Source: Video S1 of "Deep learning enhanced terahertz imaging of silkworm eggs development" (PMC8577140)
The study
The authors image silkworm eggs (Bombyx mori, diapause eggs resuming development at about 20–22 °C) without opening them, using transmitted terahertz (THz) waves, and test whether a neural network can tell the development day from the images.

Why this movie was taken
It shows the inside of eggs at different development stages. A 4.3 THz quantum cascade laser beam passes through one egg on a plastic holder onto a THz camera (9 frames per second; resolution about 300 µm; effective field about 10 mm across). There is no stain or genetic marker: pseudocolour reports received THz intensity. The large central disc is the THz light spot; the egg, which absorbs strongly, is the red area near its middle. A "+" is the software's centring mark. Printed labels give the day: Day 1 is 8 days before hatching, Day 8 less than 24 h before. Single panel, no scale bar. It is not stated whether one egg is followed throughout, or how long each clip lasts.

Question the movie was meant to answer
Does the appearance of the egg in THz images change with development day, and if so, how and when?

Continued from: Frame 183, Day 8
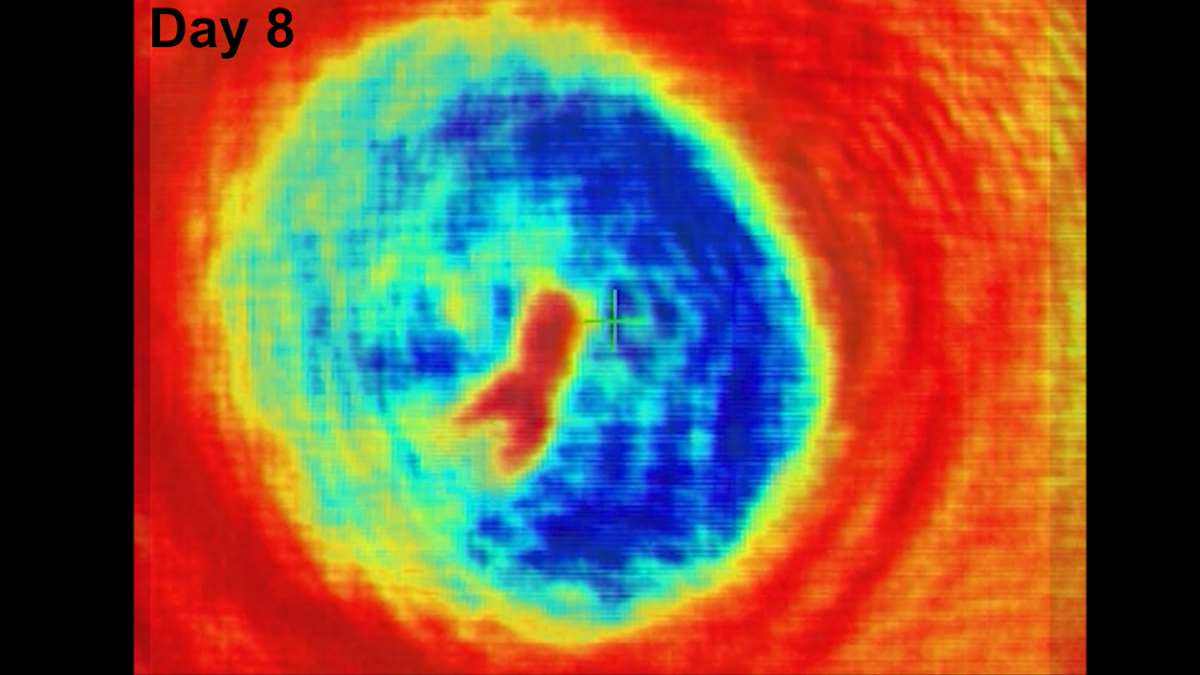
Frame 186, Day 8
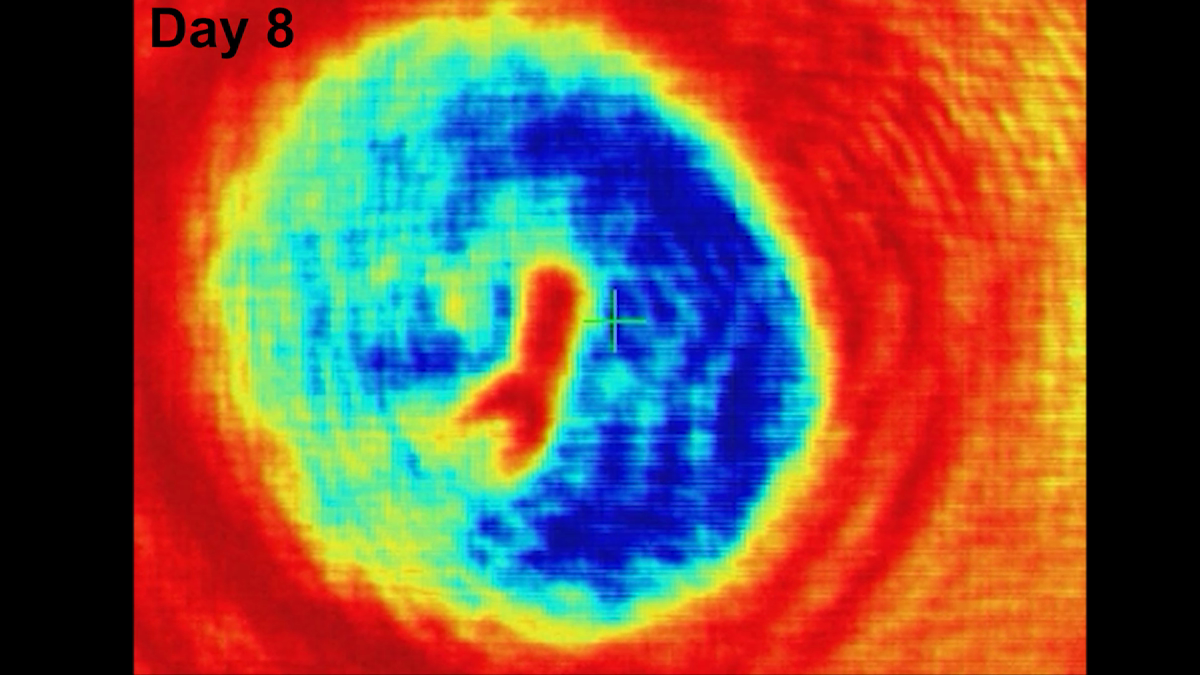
The larva reverses its small withdrawal: its free end straightens and reaches further from the anchored lower body, by roughly a tenth of the visible body length. The shift is a little over one resolution element, but the tip clearly advances, and it is complete within a frame or two. That speed fits muscle action rather than growth or swelling.

Longitudinal muscles in the front segments probably relax while haemolymph pressure extends them. Alternatively, the larva may be lowering a raised head and thorax, making a foreshortened body look longer. A single projected view cannot separate these.

Both arms of the fork stay put while the free end moves. This fits a gripping hind body, but an attached shell or second larva remains possible. The body's stronger apparent absorption comes from the dissolve finishing, not water uptake. The Day 8 label remains, so it does not tell us when this larva hatched.

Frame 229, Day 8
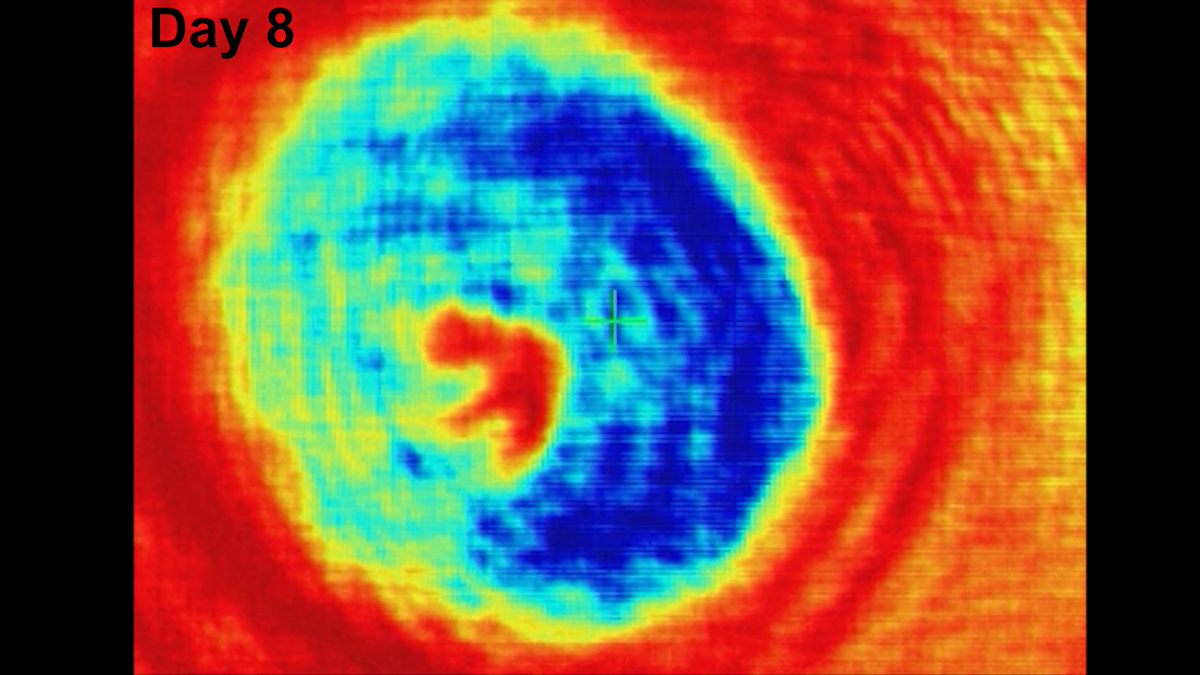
The larva sweeps its free end repeatedly, then folds it through roughly a right angle while its lower body stays put. It bends toward the side arm of the fork, nearly straightens, bends again more deeply, doubles into a compact mass, and finally pushes the tip outward. The reversal suggests active muscle control rather than drift. Longitudinal muscles on the inner flank probably shorten while those opposite relax, with haemolymph pressure keeping the body firm. The compact phase could also include lifting toward the camera, which one projection cannot reveal.

In other caterpillars, such casting of the head and thorax explores for footholds or food, a plausible but untested purpose here. The path the body leaves transmits again, so the absorption moves with its wet tissue. With the dissolve over, these poses are real rather than blended. Both fork arms remain still throughout, which fits anchored hind body or attached material and makes an active second larva less likely, though a resting one remains possible.

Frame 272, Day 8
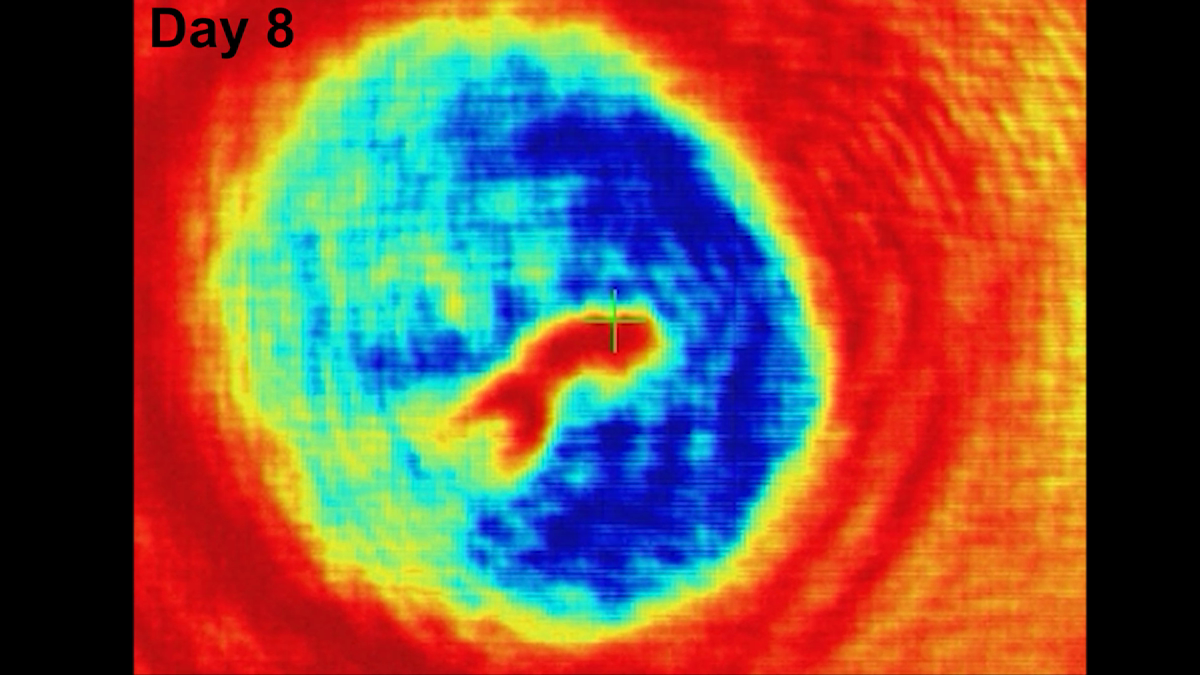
The larva swings its free end from one side of its body to the other, showing that it can bend both ways from the same anchor. It first keeps the fold toward the fork's side arm, tightens it briefly into a compact mass, then unbends into a short, upright pose, lengthens, and curves progressively until the tip points to the opposite side. The tip's bearing from the base changes by roughly 110 degrees. Longitudinal muscles on the first inner flank probably relax as those on the other flank shorten, with pressurised haemolymph transmitting the force.

The free portion looks roughly half as long again once straight. Circumferential squeezing or front segments telescoping out could do this, but so could lowering a raised head and thorax, which one projection cannot rule out.

Both fork arms stay put through this wide swing, and the body bends just above them. That strengthens the case for an anchored hind end, though attached shell or a resting second larva remains possible. The two-sided sweep fits the exploratory casting known in other caterpillars, but no target or foothold is visible.

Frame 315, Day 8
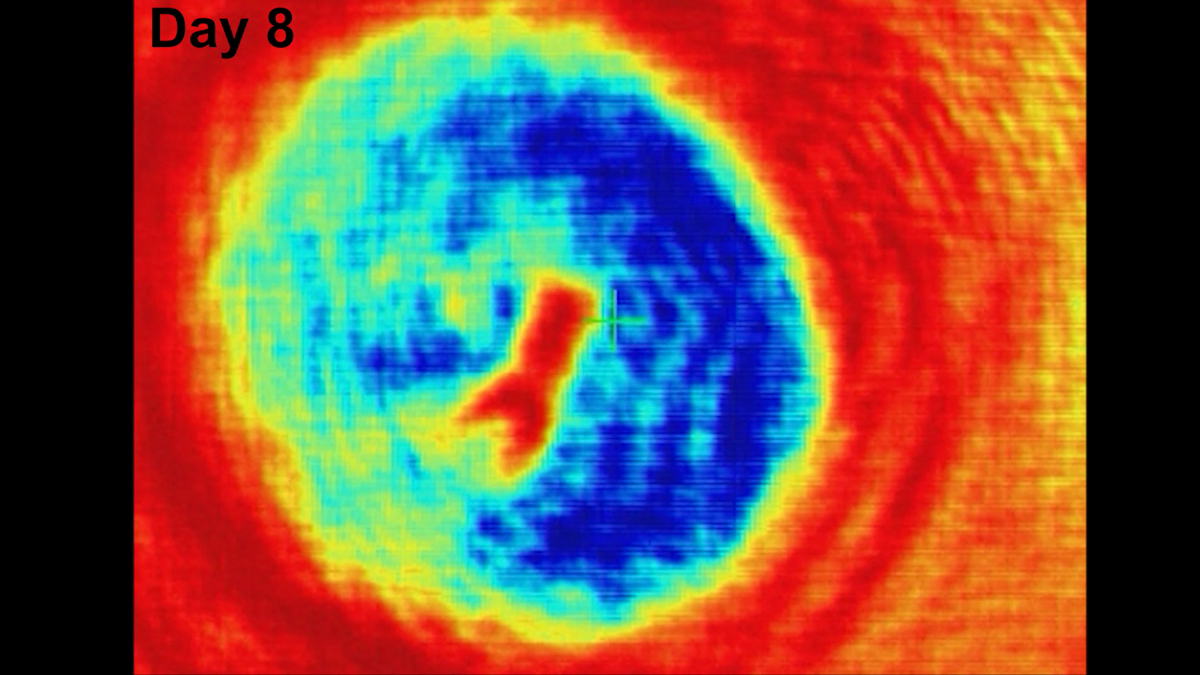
The larva reverses its sweep, folding its free end into a hook on one side, then carrying it back across the body and bending it toward the fork's side arm before straightening out. The longitudinal muscles that made the hook probably relax as those on the opposite flank take over, above one fixed anchor.

The free portion draws in as it unbends and crosses the midline in a short, upright pose, as it did on the earlier sweep. It later looks nearly twice as long in almost the same direction, so sideways bending alone cannot explain the difference. The larva may shorten its front segments, or lift its head and thorax while swinging and lower them to reach. In the short pose the free portion's shadow loses over 40% of its area, in step with its length. A body shortening at constant volume should thicken and lose only about a quarter, so lifting fits better, though blur makes this tentative and both may occur.

Both fork arms again stay still. Repeated two-sided reaching remains consistent with exploratory casting; no step forward is visible.

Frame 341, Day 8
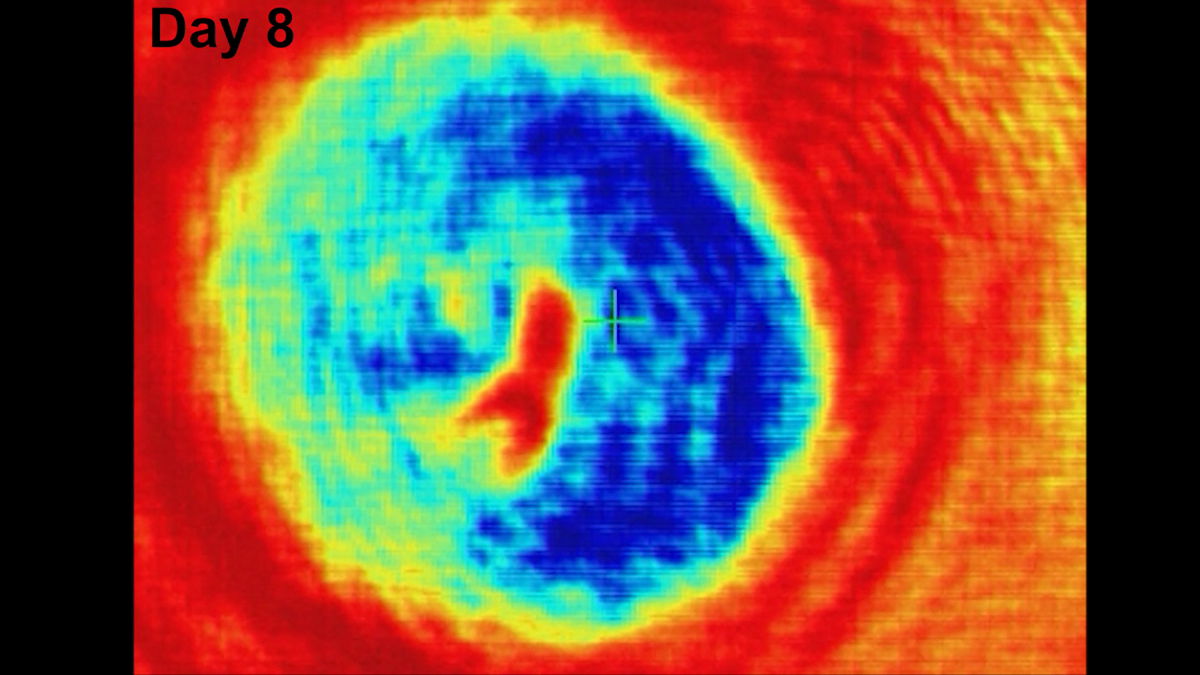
The larva now repeats its sweep on one side: it twice bends its free end away from the fork's side arm and comes part of the way back, then ends nearly upright and shorter, without crossing far to the other side. The two bends reach almost the same pose, and each is followed by a straighter reach. The strokes probably come from repeated contraction of longitudinal muscles on the same flank, with haemolymph pressure and the opposite muscles restoring the body. In fly larvae, the isolated central nervous system can produce one-sided motor activity resembling turns (PMC4637366), but two cycles here do not establish a rhythm. The flanks need not take strict turns.

A patch of weaker transmission appears inside each bend and fades as the body straightens, so it follows posture; it is probably diffraction rather than fluid or a limb. The shorter, narrower final tip could reflect withdrawal or head-lifting. Both fork arms remain fixed, and the larva does not step forward.

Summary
A silkworm egg is a sealed chorion in which an embryo turns water-rich yolk into a larva. Terahertz absorption reports mainly where that wet material lies, and it saturates quickly: at 4 THz a tenth of a millimetre of water blocks almost the whole beam (PMC7595166). From Day 1 to about Day 5 the egg stayed a compact absorber, as expected if embryo and yolk are both wet. On Day 6 a small, more transmitting spot appeared inside it; on Day 7 it was larger and off-centre; on Day 8 it opened onto the margin, leaving a C-shaped absorber. From other work, the embryo is by then a curled larva finishing its yolk and filling its tracheae with air. Gas-filled space could explain the clearing, but so could diffraction or the egg's orientation.

Still under the Day 8 label, a separate recording shows a longer absorber, most likely a newly hatched larva about 3 mm long. Its free end unfolds, swings to both sides and lengthens over a fixed, forked base, probably by flank muscles working against pressurised haemolymph. If each distinct image is one camera frame at nine per second, this recording covers about 17 seconds and its widest sweep took about 5. Hatching itself is not shown.

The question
Only partly. The egg's appearance does differ with the day label: compact on Days 1–5, with only a possible faint lightening on Day 5, then internally clearer on Day 6, off-centre on Day 7 and C-shaped on Day 8. The Day 1 frame and the first Day 8 frame above show the contrast. However, each day is a single still image held on screen, so the movie gives eight snapshots with no repeat to judge their variability. Beam brightness, egg position and perhaps egg identity also differ between days. In the study's other movie, pale centres and notches already appear under Day 1 to Day 5 labels, which weakens a late clearing as a general marker. The movie therefore does not prove that development causes the change, distinguish Days 1–4, or test the neural network.

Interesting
1. The egg's clearing is lopsided and reaches the margin by Day 8. It could mark gas beside the curled larva, tracheal air, or only diffraction and tilt. I am confident the pattern is in these images, but not that it follows development. Repeated images of individual eggs at several fixed orientations each day, with weighing and micro-CT, alongside unfertilised eggs, would test this.

2. The larva's free end reaches to both sides and repeats strokes on one side without stepping, which could be exploratory casting. I am confident of the movement, but not of its purpose. Simultaneous visible-light video, with leaf odour or footholds offered on one side, would test it.

3. The larva's forked base stays still while its free end at times looks nearly twice as long as at others. Its shadow shrinks in step with its length, which favours head-lifting over telescoping, though blur makes this tentative. The base could be a gripping hind body, attached shell or a resting second larva. Paired top and side views would separate these.

